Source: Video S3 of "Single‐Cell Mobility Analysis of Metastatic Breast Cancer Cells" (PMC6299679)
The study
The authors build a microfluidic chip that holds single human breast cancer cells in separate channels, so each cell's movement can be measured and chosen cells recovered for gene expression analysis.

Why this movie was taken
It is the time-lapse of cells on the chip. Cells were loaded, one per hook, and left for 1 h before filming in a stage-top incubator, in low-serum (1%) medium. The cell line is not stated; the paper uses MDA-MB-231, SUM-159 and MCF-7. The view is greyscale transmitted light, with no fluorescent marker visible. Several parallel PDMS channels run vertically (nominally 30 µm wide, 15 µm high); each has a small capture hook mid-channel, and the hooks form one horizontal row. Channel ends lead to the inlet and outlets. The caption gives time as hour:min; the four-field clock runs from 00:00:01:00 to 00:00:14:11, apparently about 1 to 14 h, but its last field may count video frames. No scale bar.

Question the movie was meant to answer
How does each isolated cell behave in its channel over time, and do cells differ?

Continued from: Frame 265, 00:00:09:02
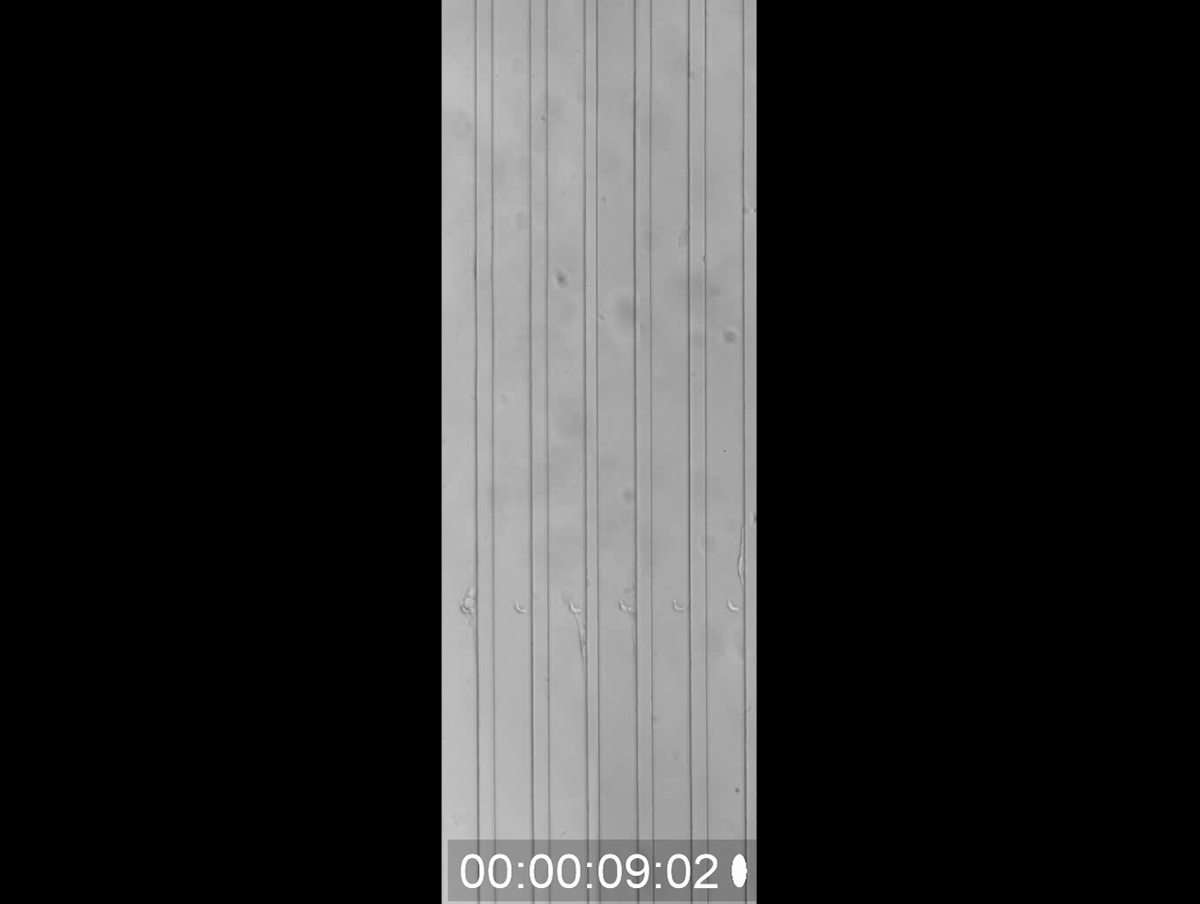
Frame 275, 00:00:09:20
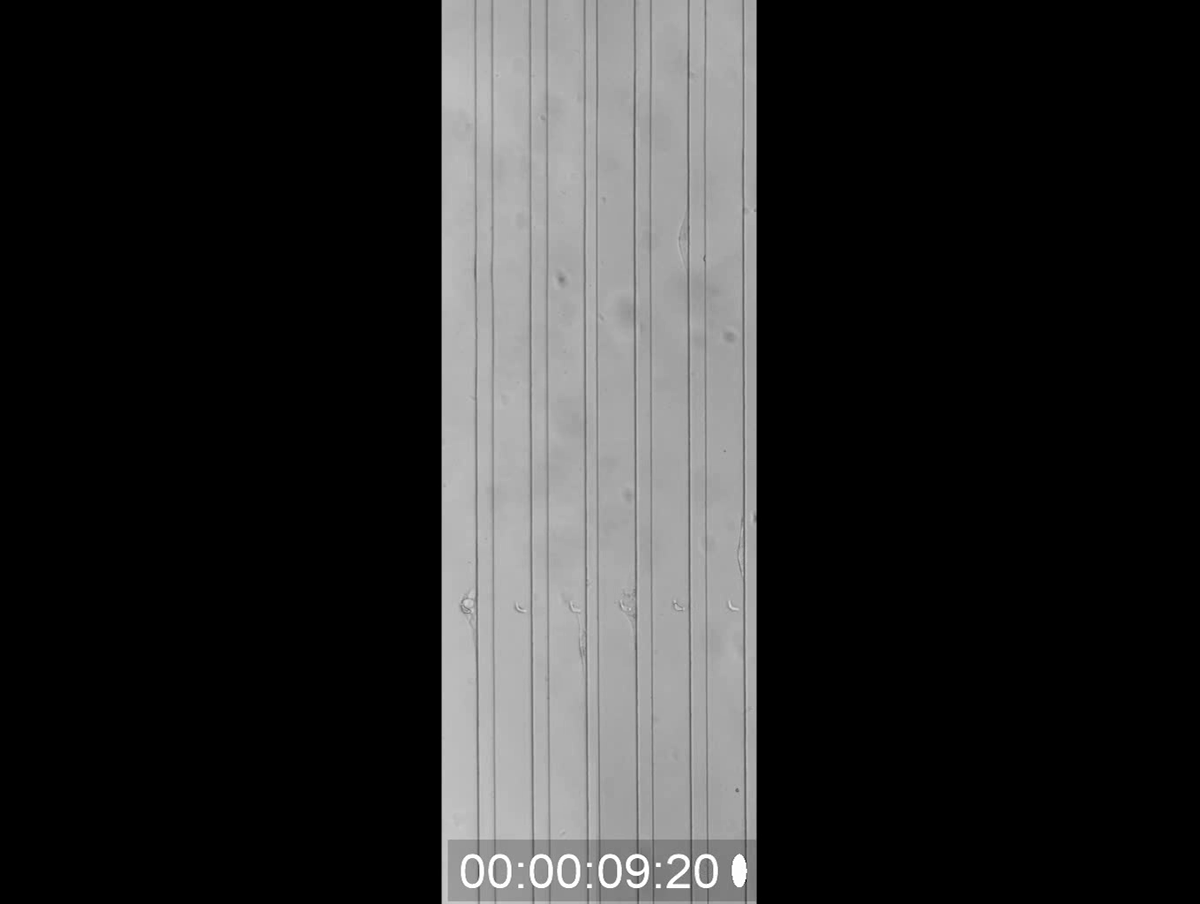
The last cell now confirms what I suspected: its body moves up into the front it had already extended. Its thick middle rises roughly 10 µm in 18 minutes, mostly in the first ten or so, and the upper tip advances a similar distance, while the rear gains only about half as much, leaving the cell slimmer. Actomyosin tension is probably drawing the cytoplasm forward while rear adhesions release slowly.

The fifth cell, visible again in the final focus, has hardly moved. At its recent pace it would have climbed about 13–18 µm, so this is a real pause. It stays bowed against the wall with tapers at both ends, which suggests that adhesions balance contraction without a loss of polarity.

The third cell keeps its lower front, and its granular part slides roughly 5–8 µm farther down while a thin tail still reaches its hook, so its slow descent continues. The fourth cell sinks a few micrometres more, and its granular material now surrounds its hook, so it straddles it. The first looks rounder at its hook, but mainly in the final focus, and it keeps its lower taper, so this isn't clear evidence of rounding up.

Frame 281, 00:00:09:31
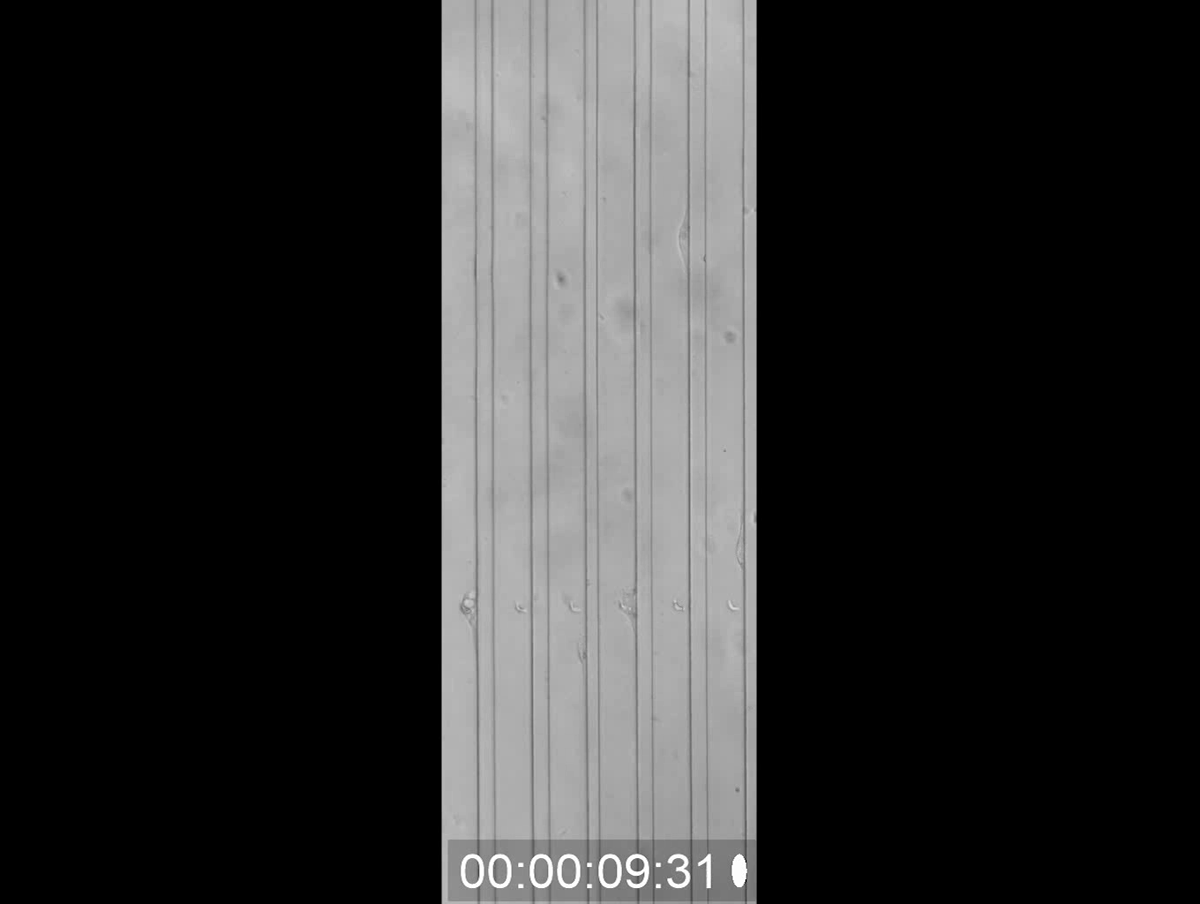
The third cell lets go of its hook. The thin tail that still reached the hook at 09:20 shortens and is gone by 09:31, although the hook itself is about as clear as before, and the cell's thick part bulges out against the wall a few micrometres lower. Actomyosin tension has probably released the rear adhesions at the old upper end, while the lower tip shows no clear advance yet. Focus shifts midway through, so the exact moment of release is uncertain.

The fifth stays in its pause. At its earlier climbing pace it should have risen about 8–11 µm, but its rear stays put and its belly hardly shifts. Its upper taper looks a few micrometres longer along the wall, perhaps the front probing ahead while rear adhesions still hold; this small extension needs later confirmation.

The last cell keeps its place above its hook, its rear perhaps drawn up a few micrometres.

The first cell keeps a thick, rounded part at its hook through different focal settings, so that roundness is probably real. Its persistent lower taper means it hasn't detached. The fourth still straddles its hook.

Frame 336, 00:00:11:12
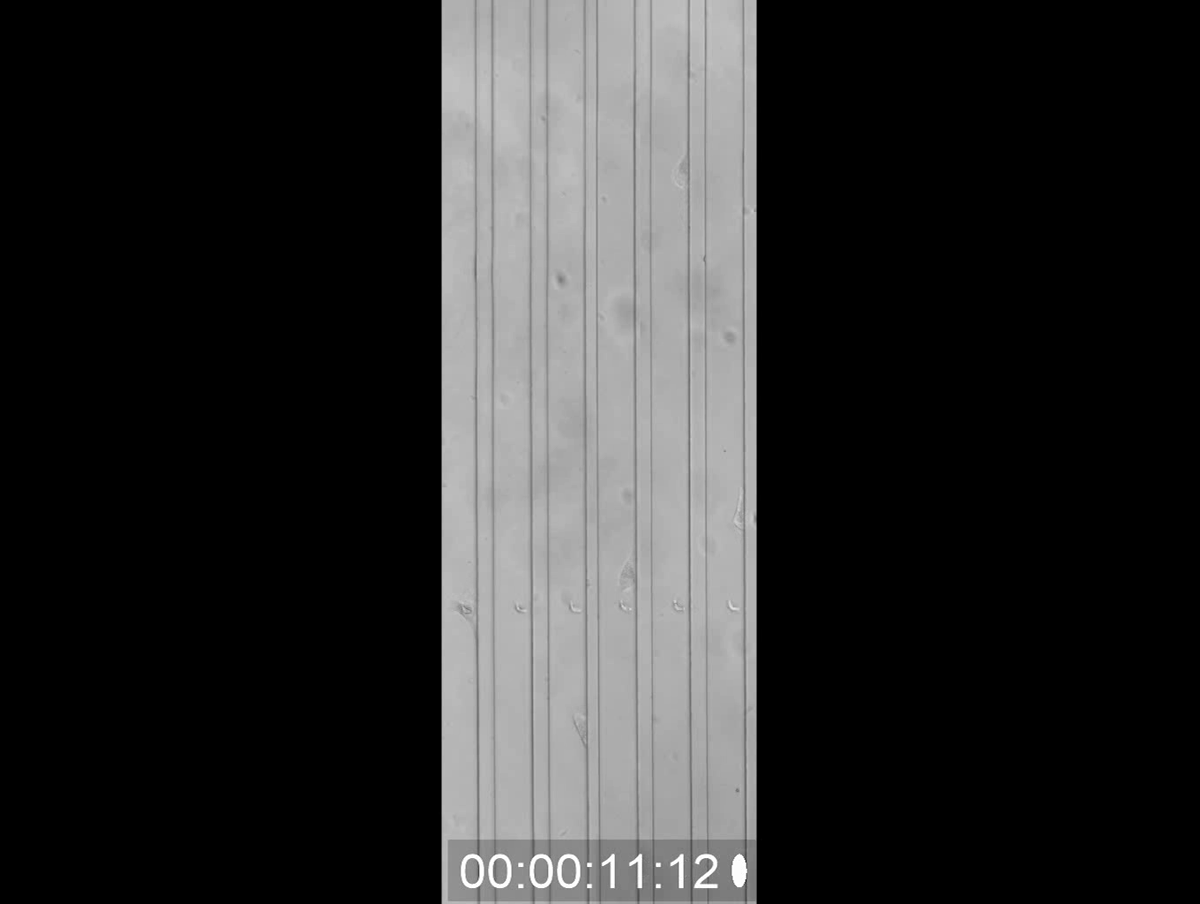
The fourth cell finally leaves its hook, so four of the five cells are now free. It gathers into a bright, thick body at the hook while a thin tail persists below. That tail lets go between about 10:45 and 10:55, and the cell spreads into a fan with a tapering upper front, its body roughly 20–25 µm higher. Actomyosin tension probably built until the lower adhesions failed, so the process below the hook became a rear rather than a new front.

The third cell follows its release from the hook with a steady crawl down of roughly 60 µm in 101 minutes. The fifth resumes its climb, rising roughly 50 µm. It first extends a long upper taper, then moves its body mainly in the last half hour. The last cell pulls in its rear, becomes compact around 10:39, then rebuilds its front, gaining about 20–25 µm. Opposite directions and staggered steps argue against shared drift along the channels.

Only the first cell remains at its hook, but its grip is shifting. From about 10:40 its upper part comes away from the hook-side wall and spreads toward mid-channel, leaving a shorter lower taper as its clearest hold on that wall.

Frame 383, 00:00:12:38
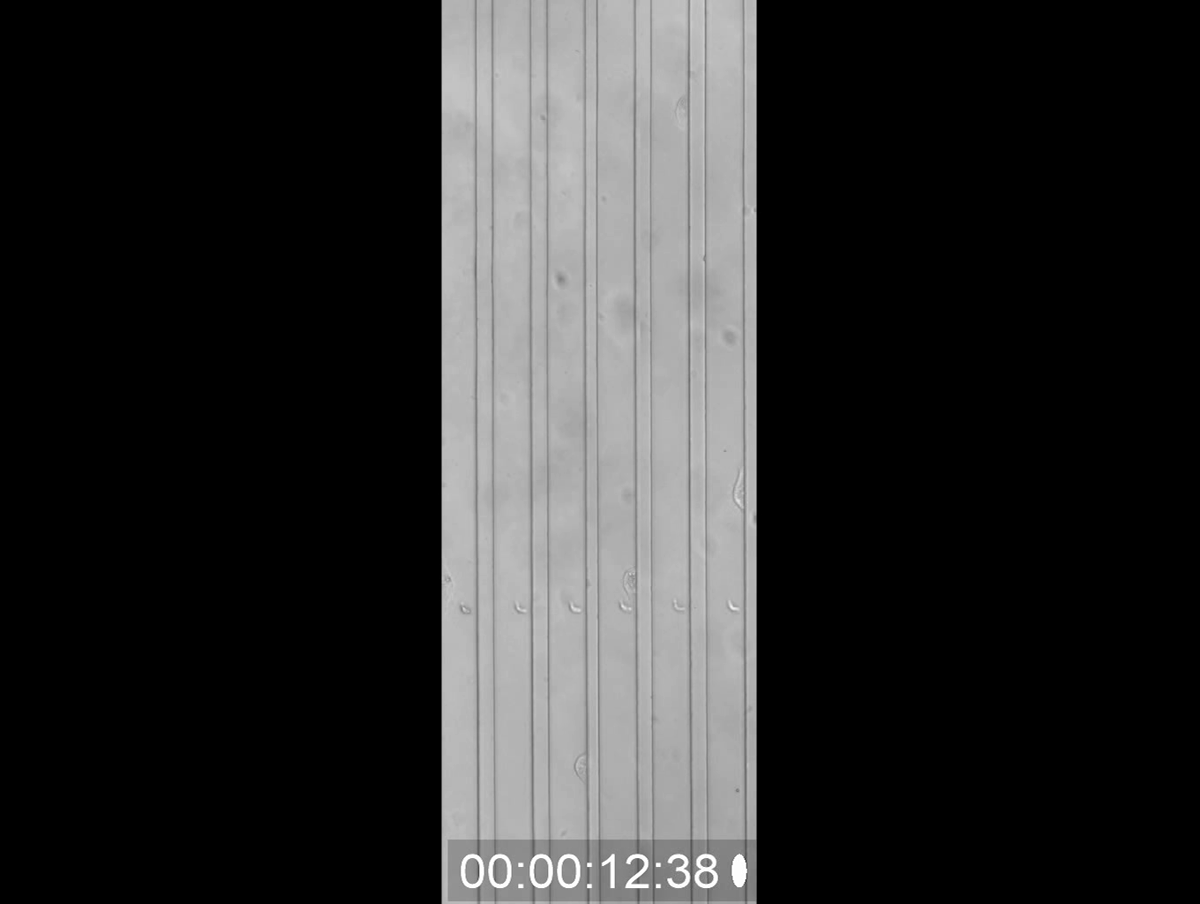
The first cell breaks free of its hook and crosses its channel, so all five cells have now left theirs. By about 11:35 it stretches diagonally, one end on the hook-side wall below the hook and the other reaching toward the opposite wall. The lower taper lets go at about 11:40–11:45, and after a compact pause at the hook the cell lies by 12:06 against the far side, above a bare hook, then moves up to roughly 20 µm above it at the edge of view. A new foothold across the channel probably gave actomyosin something to pull against when the old adhesions failed. Its long stay may therefore reflect grip on both sides of the hook rather than an inability to move.

The third cell crawls another 30 µm or so down. Its rear pulled in fastest between 11:26 and 11:41, leaving a shorter, rounder body against the wall. The fifth climbs roughly 50 µm, fairly steadily. The last bulges, then re-extends its upper taper, gaining about 15 µm.

The fourth loses its upper taper, slips back toward its hook until about 11:45, then recovers and rounds up without net advance, so leaving the hook didn't ensure sustained migration.

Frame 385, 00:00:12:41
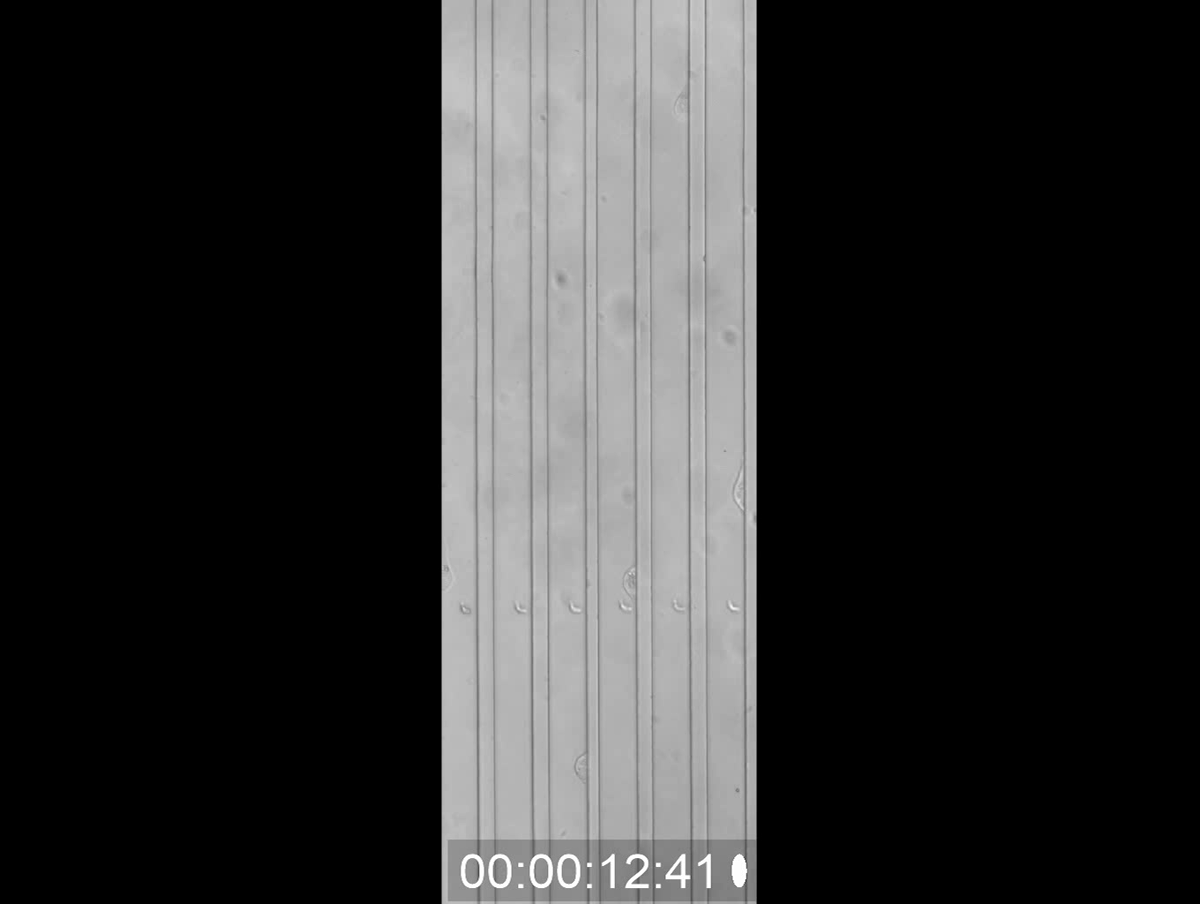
The first cell continues up from its hook. Its granular part rises by roughly 8 µm while its lower end draws in by a similar amount, leaving a blunter rear and a slim upper taper along the edge of view. This fits adhesions above holding while actomyosin tension releases the rear, and supports an upward front, though part of the cell is out of sight. The fifth cell also gains roughly 5 µm, with its upper taper visible along the side wall again.

Both changes appear only in the final step, while fixed hooks and debris stay put, so they aren't stage drift. The clock may advance while an image repeats, so an apparent 2–3 µm per minute isn't a reliable speed.

The third and last cells show no clear advance. The fourth stays above its hook, a short taper still reaching toward it, so my "rounds up" overstated its rounding: it probably retains some rear attachment.

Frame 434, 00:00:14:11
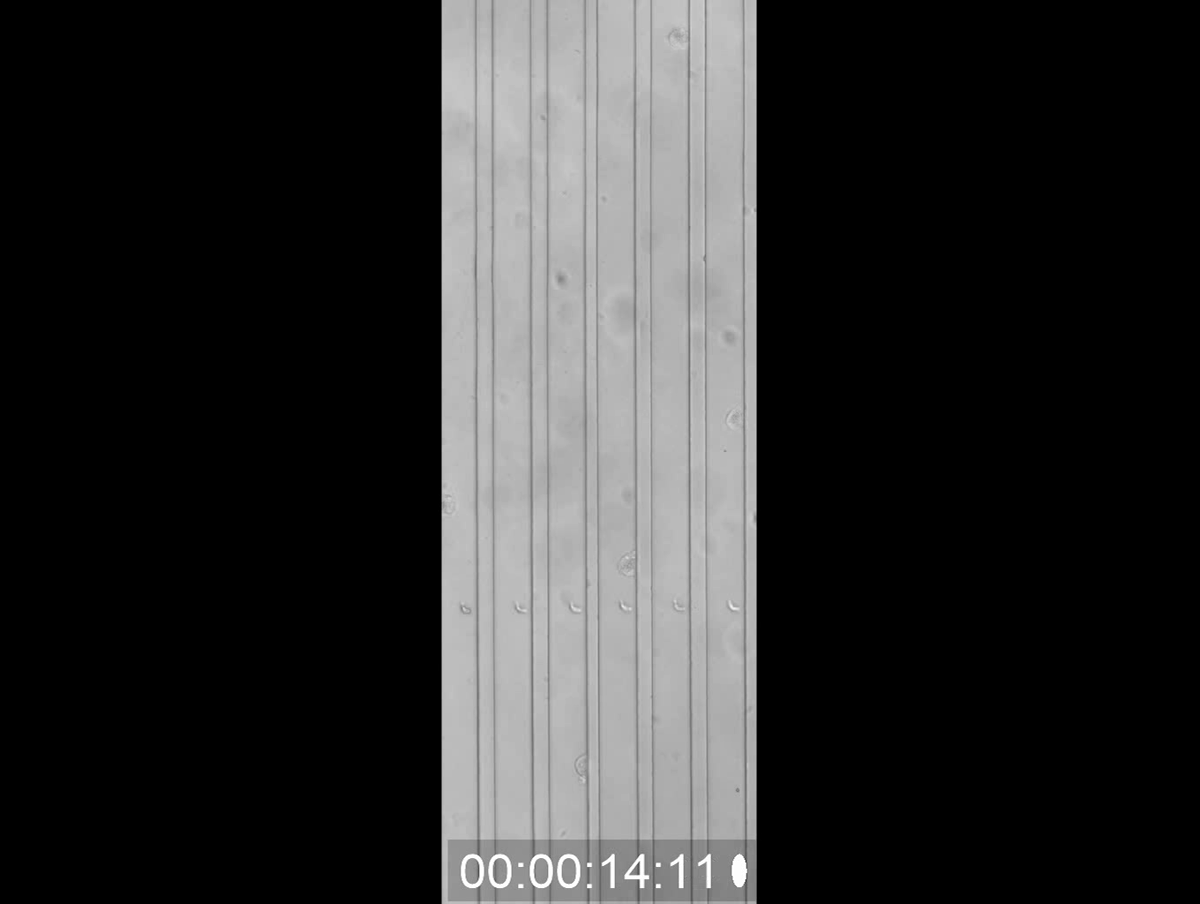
The first cell, hook-bound for about 11 h, now climbs roughly 55 µm in 90 minutes, matching the fifth (about 50 µm). Its slim upper taper persists to about 13:40, and its body follows steadily until it stalls after 13:56. The last cell also gains about 55 µm, far more than its recent 15 µm, so a cell's mobility changes with time and an early snapshot would misrank these cells.

The third cell, which should have crawled about 30 µm down, stays put, a real pause. From about 13:10 a small bright body sits at its upper end, and from about 13:50 one sits at its lower end, perhaps membrane blebs or loose debris. The fourth rises, slips back around 13:42, then climbs again, netting about 12 µm; the taper toward its hook has gone, so that rear attachment has probably released.

Between about 13:40 and 14:05 all four upward cells lose their tapers and round up, the fifth within only a few minutes near 14:00. The hooks keep the same appearance, so focus alone doesn't explain it. Contraction outpacing protrusion in each cell is possible, but the close timing makes a shared stress or disturbance plausible. The cells remain beside their walls, so this doesn't show that they have lost grip.

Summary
Each isolated breast cancer cell migrates along its channel by extending a front and then releasing its rear. In other mesenchymal-type cells, actin drives the front, integrins grip and actomyosin contraction draws up the body. Here that machinery is inferred from shape.

At 01:00 five stretched cells sit at or near their hooks. The fifth leaves first and climbs roughly 400 µm by 14:11, in bursts and pauses, without a clear reversal. The last cell begins below its hook, clears it by 08:29 and ends roughly 165 µm higher. The third keeps a shrinking upper process until about 07:50, loses it by about 08:10 while a lower one takes over, releases its hook by 09:31 and ends roughly 140 µm below its start. The fourth slides roughly 30 µm back onto its hook between about 04:40 and 09:20, climbs off when its lower tail releases at about 10:45–10:55, and gains little net distance. The first remains at its hook until about 12:00, crosses to the opposite wall, then climbs roughly 80 µm. By 14:11 all five look compact. Distances assume 30 µm channels.

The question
The movie answers this partly. Isolated cells clearly differ in departure time, direction, persistence and distance, as comparison of 01:00 with 14:11 shows. At 06:43 the fifth is far up its channel while the first, third and fourth remain at their hooks. At 09:20 the third lies below its hook while the fifth and last are above theirs. The authors' caption describes persistent movement along the wall in one direction; the fifth fits this well, but the third reverses polarity and the fourth moves back and forth. In tapered microchannels too, cells of one line either carried on or turned back (PMC3112217).

Mobility is not a fixed rank, however: the first cell looks immobile at 09:20 yet later matches the fifth's pace. Five cells, faint outlines and an unstated cell line prevent population estimates. The movie cannot separate heritable differences from temporary states, or show metastatic potential.

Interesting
1. The four upward cells round up between about 13:40 and 14:05, while the downward one is already compact. The near-synchrony is fairly clear and isn't explained by focus, but a common cause is uncertain: shared stress, a disturbance of the chip or coincident contraction could each produce it. Longer filming with viability and adhesion reporters, with and without fresh serum, could test it.

2. The first cell changes from about 11 h at its hook to sustained migration, after stretching across its channel toward the opposite wall. Balanced adhesions or hook confinement may hide its motility until a new foothold forms. The switch is clear, its cause is not. Hook-free channels, traction measurements and paxillin imaging could separate these, and repeated tracking would show whether early mobility predicts later mobility.

3. Four cells follow the same side wall, the one nearer the hooks, whereas the first climbs beside the opposite wall. Corners could offer extra adhesion on either side, with loading deciding which wall a cell meets first. The association with walls is fairly strong, guidance by them only probable. Mirrored hooks, altered wall coating and three-dimensional actin imaging could test it; bead tracking would exclude residual flow.

